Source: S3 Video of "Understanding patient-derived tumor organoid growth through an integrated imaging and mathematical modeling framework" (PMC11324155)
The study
The authors culture organoids from the colon tumours of three patients (lines UK, UP and US), image them without labels, use a trained neural network to outline each object and call it live or dead, track objects over time, and fit mathematical growth models to the measurements.

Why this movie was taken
It shows the image processing and tracking for one line, UP (stage 4 colon tumour), with no drug treatment described. Dissociated single cells, 1,000 per well, were seeded in basement membrane extract gel in a 96-well plate and cultured for 4 days before Day 0. Imaging is brightfield on a confocal microscope; each picture is a stack of Z planes merged into one 2D image by extended focal imaging. Imaging days are 0, 3 and 5. In overlays, blue marks objects called live, red those called dead, and green lines are tracks; the first and last frames are grey with no obvious overlay. The file has 7 frames for three imaging days, so the day of each frame is unsure. Single panel; no clock or scale bar seen.

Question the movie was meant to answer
Do individual objects change in size, shape or live/dead call between imaging days, and can each be followed?

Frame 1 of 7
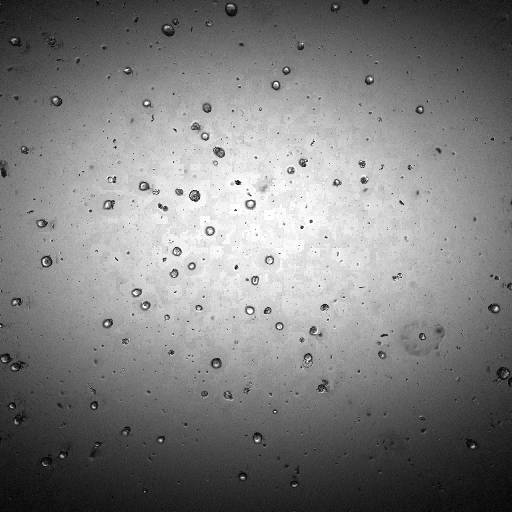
Colon tumour cells from patient line UP are rebuilding small epithelial colonies from single dissociated cells, each held in a laminin- and collagen-rich basement membrane gel. In such cultures generally, gel contact through integrins supports survival of cells that have lost their neighbours, and those able to proliferate divide into a cohesive ball, sometimes around a lumen. Others stall or die, since tumour cells differ in clonogenic capacity. With no drug described, the experiment asks how growth and death play out from one founder to the next, which requires following each object across days.

The population is at an early, sparse stage, probably Day 0 after four days of culture. Many bodies are separate and round, about 45–70 µm across, which is too wide for typical single cells, so they are probably small compact colonies that have already divided; smaller bodies may be single cells or fragments. Many have a smooth, sharp rim and a bright refractile centre, consistent with intact membranes. Others are dark, granular or ragged, and fine particles lie between them, suggesting that some cells died after dissociation. A few bodies touch, which could reflect division, chance seeding or overlap in the merged depth stack. The wide, faint ring around one small body is unexplained; a thin-walled cyst or a gel defect is possible. Unlabelled contrast suggests viability but cannot prove it.

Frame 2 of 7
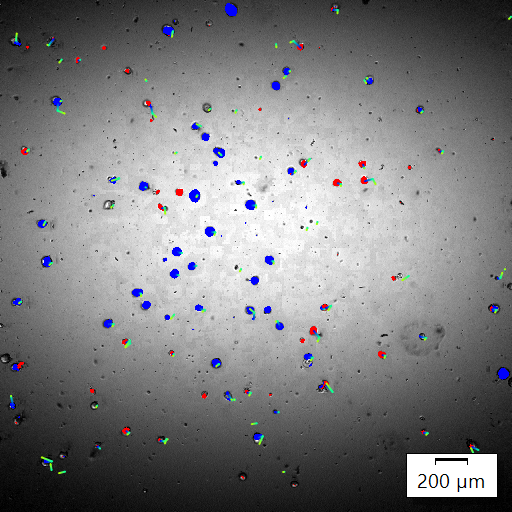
The colonies have not changed over this interval: the same bodies sit in the same places with the same outlines, so this is almost certainly the same imaging day with the network's calls added. Many rounded bodies are about 50–70 µm across against the scale bar, which supports the reading that they are multicellular colonies. That fits several divisions in the four days before Day 0, though aggregation could contribute.

Live calls fall mostly on larger, smooth-rimmed bodies, and many dead calls on smaller ones, some of them granular. This may mean that cohesive epithelium and failing cells already coexist without drug, but the classifier reads shape and texture, not membrane integrity, and several bodies called dead are compact and rounded. Several bodies carry both calls, reflecting either partial death within a colony or uncertain classification. The short tracks probably link other imaging days. Many around the central colonies run the same way, as a shared shift of gel or stage would produce, while others point elsewhere. Individual displacement or mislinking could explain those, so the tracks do not establish migration.

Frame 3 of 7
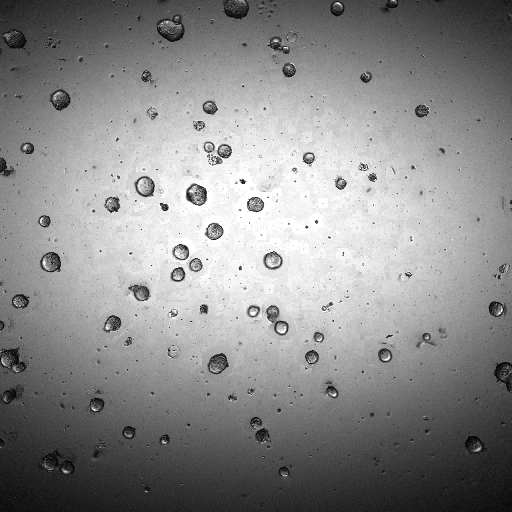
Many colonies have grown, so this is a later imaging day, probably Day 3. Several that can be matched by position, such as the large ones near the centre, have roughly doubled in diameter, from about 60–70 to 120–130 µm; others widened about 1.5-fold. If solid, doubling is about eightfold in volume, or three rounds of division; lumen swelling or fusion could contribute. Colonies and debris share a shift of about 25 µm, so the gel or stage moved and the colonies themselves stayed in place.

Growth is uneven: some neighbours enlarge much less, while a few previously smooth bodies called live are now granular or pale, or cannot be found. That suggests death and disintegration, though drift out of the stack could explain the missing ones. Debris persists, probably because the gel holds it and no phagocytes are expected in this epithelial culture.

About six bodies called dead earlier, including one right of centre, are now larger, smooth and refractile. Dead colonies would not regrow, so those calls were probably wrong. Two others called dead beside it are still small and granular, so some calls may have been right. The wide ring has given way to a small branched remnant beside its round body, making a stable cyst unlikely.

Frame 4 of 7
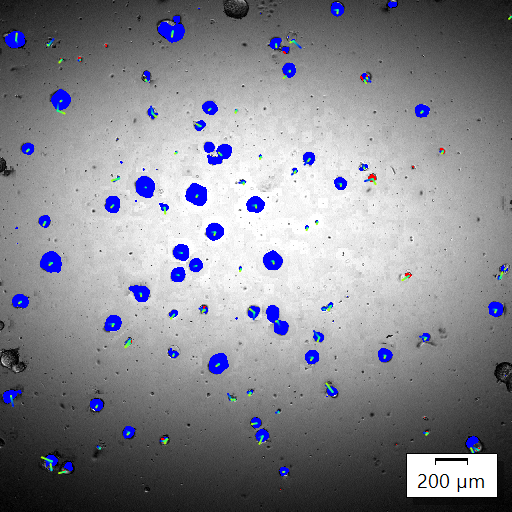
The colonies did not change over this interval: every body keeps its place, size and outline, so this is almost certainly the same imaging day with the network's calls added. Nearly all the large, smooth colonies are now called live, including several called dead earlier. This supports misclassification at the earlier time rather than recovery, so the shift toward live calls cannot be read as falling mortality.

Dead calls are now confined mainly to small, granular bodies, as expected if failed founders stay small while cohesive epithelium expands. However, several ragged clusters are called live, and one colony near the scale bar is called live with a few dead specks, so the boundary between stalled, dying and dead remains uncertain.

Most large colonies have tracks shorter than their own diameter, many slanting alike. That suggests growth in place with a slight shared shift of gel or stage, not active migration. Most colonies cut by the image border are left uncalled, possibly because their full size cannot be measured, although one small colony cut by the top border is called live.

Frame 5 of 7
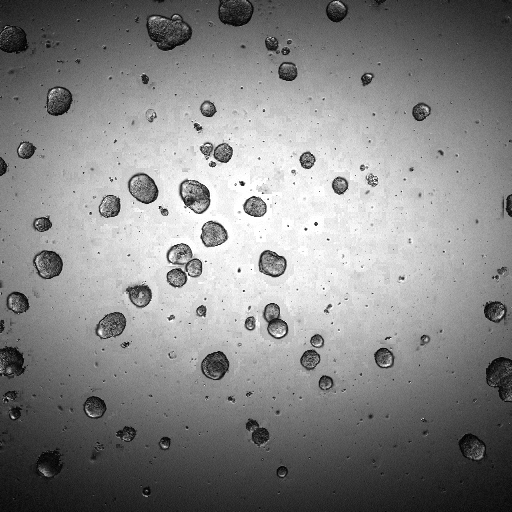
The larger colonies have grown again, so this is a later imaging day, probably Day 5. Matched ones near the centre now span about 130–190 µm, roughly 1.3–1.5 times wider than before. If they are solid, that is about 2–3-fold in volume, or between one and two doublings. Many are now oval, notched or lobed, probably from uneven proliferation or contact, and their darker interiors suggest thicker tissue, though lumens cannot be excluded.

Two colonies near the lower-left corner, about 105 and 90 µm wide and almost touching before, are now a single rounded body about 160 µm wide, and the smaller one's former place is empty. They have probably fused, though one could have slipped above or below the other.

Outcomes are diverging. In one central cluster, one colony enlarges while a smooth neighbour called live turns granular and an already granular one shrinks; another granular body has become a pale ghost, consistent with death. The granular cluster called dead right of centre is wider, about 65 µm from 50, but looser, as if its cells were coming apart rather than forming cohesive epithelium.

The colony near the scale bar that carried both calls is now larger and smooth, so its partial dead call was probably wrong. One small colony now lies where its earlier track pointed, suggesting that tracks include future positions.

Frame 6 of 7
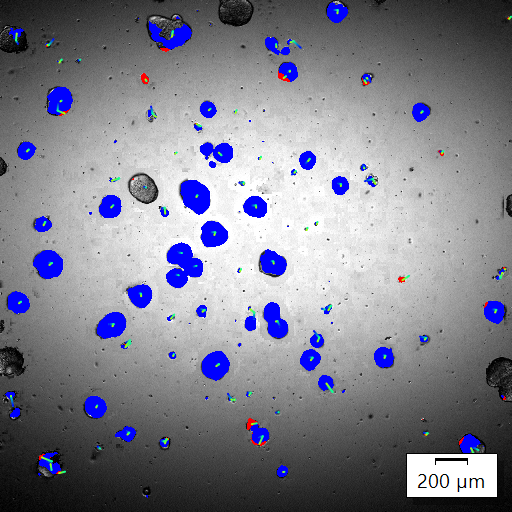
The colonies did not visibly change: each keeps its place, size and outline, so this is almost certainly the same day, probably Day 5, with calls added. Nearly all the larger, smooth epithelial colonies are called live, consistent with continued growth without drug.

The small dead patches on several large colonies sit at their rims. Nutrient or oxygen shortage would be expected to kill the core first, so these are more likely edge misclassification, though local shedding of dying cells is possible. The granular cluster right of centre, called dead earlier, and the pale ghost now carry live calls. Neither has formed a smooth, cohesive colony, so this is not evidence of recovery.

One large, intact colony left of centre is almost entirely uncalled, so cutting by the image border cannot explain every omission. Touching colonies merge in the outlines, which could mimic sudden growth or fusion. The single rounded colony at the lower left is crossed by several unconnected tracks, so the link does not record whether its two predecessors fused. Most large colonies lie over the same short tracks drawn in the earlier overlays; these already span all the imaging days and fit expansion in place.

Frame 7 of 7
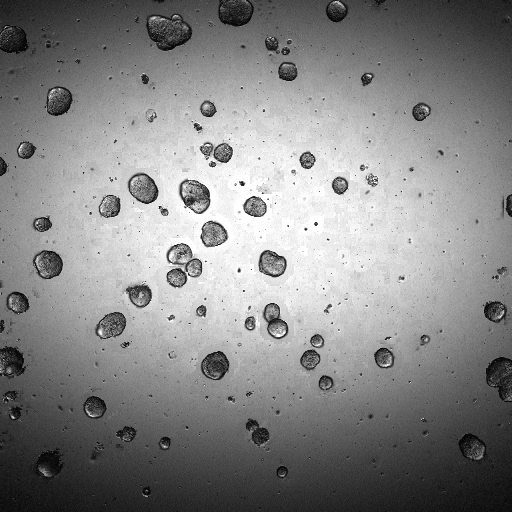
The colonies did not change over this interval: every body keeps its place and size, so this is almost certainly the same day, probably Day 5, with the overlay removed.

The bare view lets the calls be checked against the epithelium. The touching pair below centre and the nearby trio keep distinct boundaries, so these are neighbouring colonies in contact or overlapping in the merged depth stack, not fused ones. The uncalled colony left of centre has an intact, smooth rim, so its omission says nothing about its health. Rims under several dead patches look unbroken, which strengthens misclassification, but a few colonies near the left side have ragged, granular fringes where cells may be shedding or dying.

The granular cluster right of centre and the pale ghost still look like failed founders despite their live calls. Expanded colonies thus sit among stalled or dead ones without drug, perhaps reflecting unequal proliferative capacity. One large central colony contains a dark patch, which could be trapped debris, dying cells or overlap.

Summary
Colon tumour cells of line UP, held in basement membrane gel, rebuilt small epithelial colonies that expanded mostly where they sat. In such cultures generally, matrix contact supports survival and proliferation builds a cohesive ball. At the first time point (frames 1–2, probably Day 0), many smooth colonies were about 50–70 µm wide, so they had probably already divided since seeding. By the second (frames 3–4, probably Day 3), well-matched ones had widened 1.5- to 2-fold, most of them to about 100–130 µm. By the third (frames 5–7, probably Day 5), most of these spanned about 130–190 µm, and some were oval, notched or lobed. If solid, they gained roughly four- to ninefold, then two- to threefold, in volume; lumens cannot be excluded. Two colonies near the lower-left corner became one rounded body between the second and third time points, probably by fusion. Other founders stayed small, turned granular or could no longer be found. Growth and apparent failure thus coexisted among neighbours without drug, perhaps because founders differ in proliferative capacity. Changes came only between imaging days.

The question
The movie answers it partly. Size change is clear: many central colonies match by position across frames 1, 3 and 7 and enlarge each time. Shape change is also visible, mainly in frame 7. Live/dead calls change too, but not reliably as biology: about six bodies called dead in frame 2 later grew as smooth colonies, and a granular cluster called dead in frame 4 was called live in frame 6 while it loosened. Isolated large colonies can be followed: their short tracks fit a shift of about 15–25 µm shared with the debris. Small bodies, border colonies and touching colonies whose outlines merge are uncertain, and one intact colony is almost uncalled in frame 6. Near the left edge, two bodies in frame 1 appear as one mass in frame 3 and as two again in frame 5, so a missing body is not necessarily dead. The days assigned are inferred, and no independent viability marker is shown.

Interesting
1. The two lower-left colonies, about 105 and 90 µm wide in frame 3, share one outline about 160 µm wide in frame 5, and the smaller one's place is empty. A large colony near the top edge also gains contact with a small neighbour, whose rim is still partly visible in frame 7. In chicken intestinal organoids, bodies that collide in gel while growing or moving do fuse (PMC6514079), so a polyclonal organoid is possible. Fusion is likely at the lower left and uncertain at the top; overlap in the merged depth stack is the alternative. Mixing two fluorescently tagged populations and imaging in 3D would tell.

2. The small body once inside the wide ring widens only from about 45 to 60 µm, roughly a doubling in volume and close to the pixel size, and has a dark, uneven part by frame 5. A body right of centre that starts at almost the same width, and was called dead, reaches about 105 µm. In mouse cancer organoids, starting size was the only tested baseline feature that altered growth, with support from patient-derived ones (PMC8956720), so similar starts with different outcomes may point to differences between founders. I am fairly sure of the contrast, unsure why. A live/dead dye, EdU or Ki67 staining, and replating would test this.

3. Growth did not clearly slow. Eight well-matched colonies averaged about 0.8 volume doublings per day in both intervals (0.6–1.1, then 0.6–0.9), with some slowing and others steady or faster. Crowding or diffusion limits are therefore not evident at these sizes. Confidence is moderate, given inferred days and 2D widths. Daily 3D volumes, EdU pulses and a hypoxia probe would help.

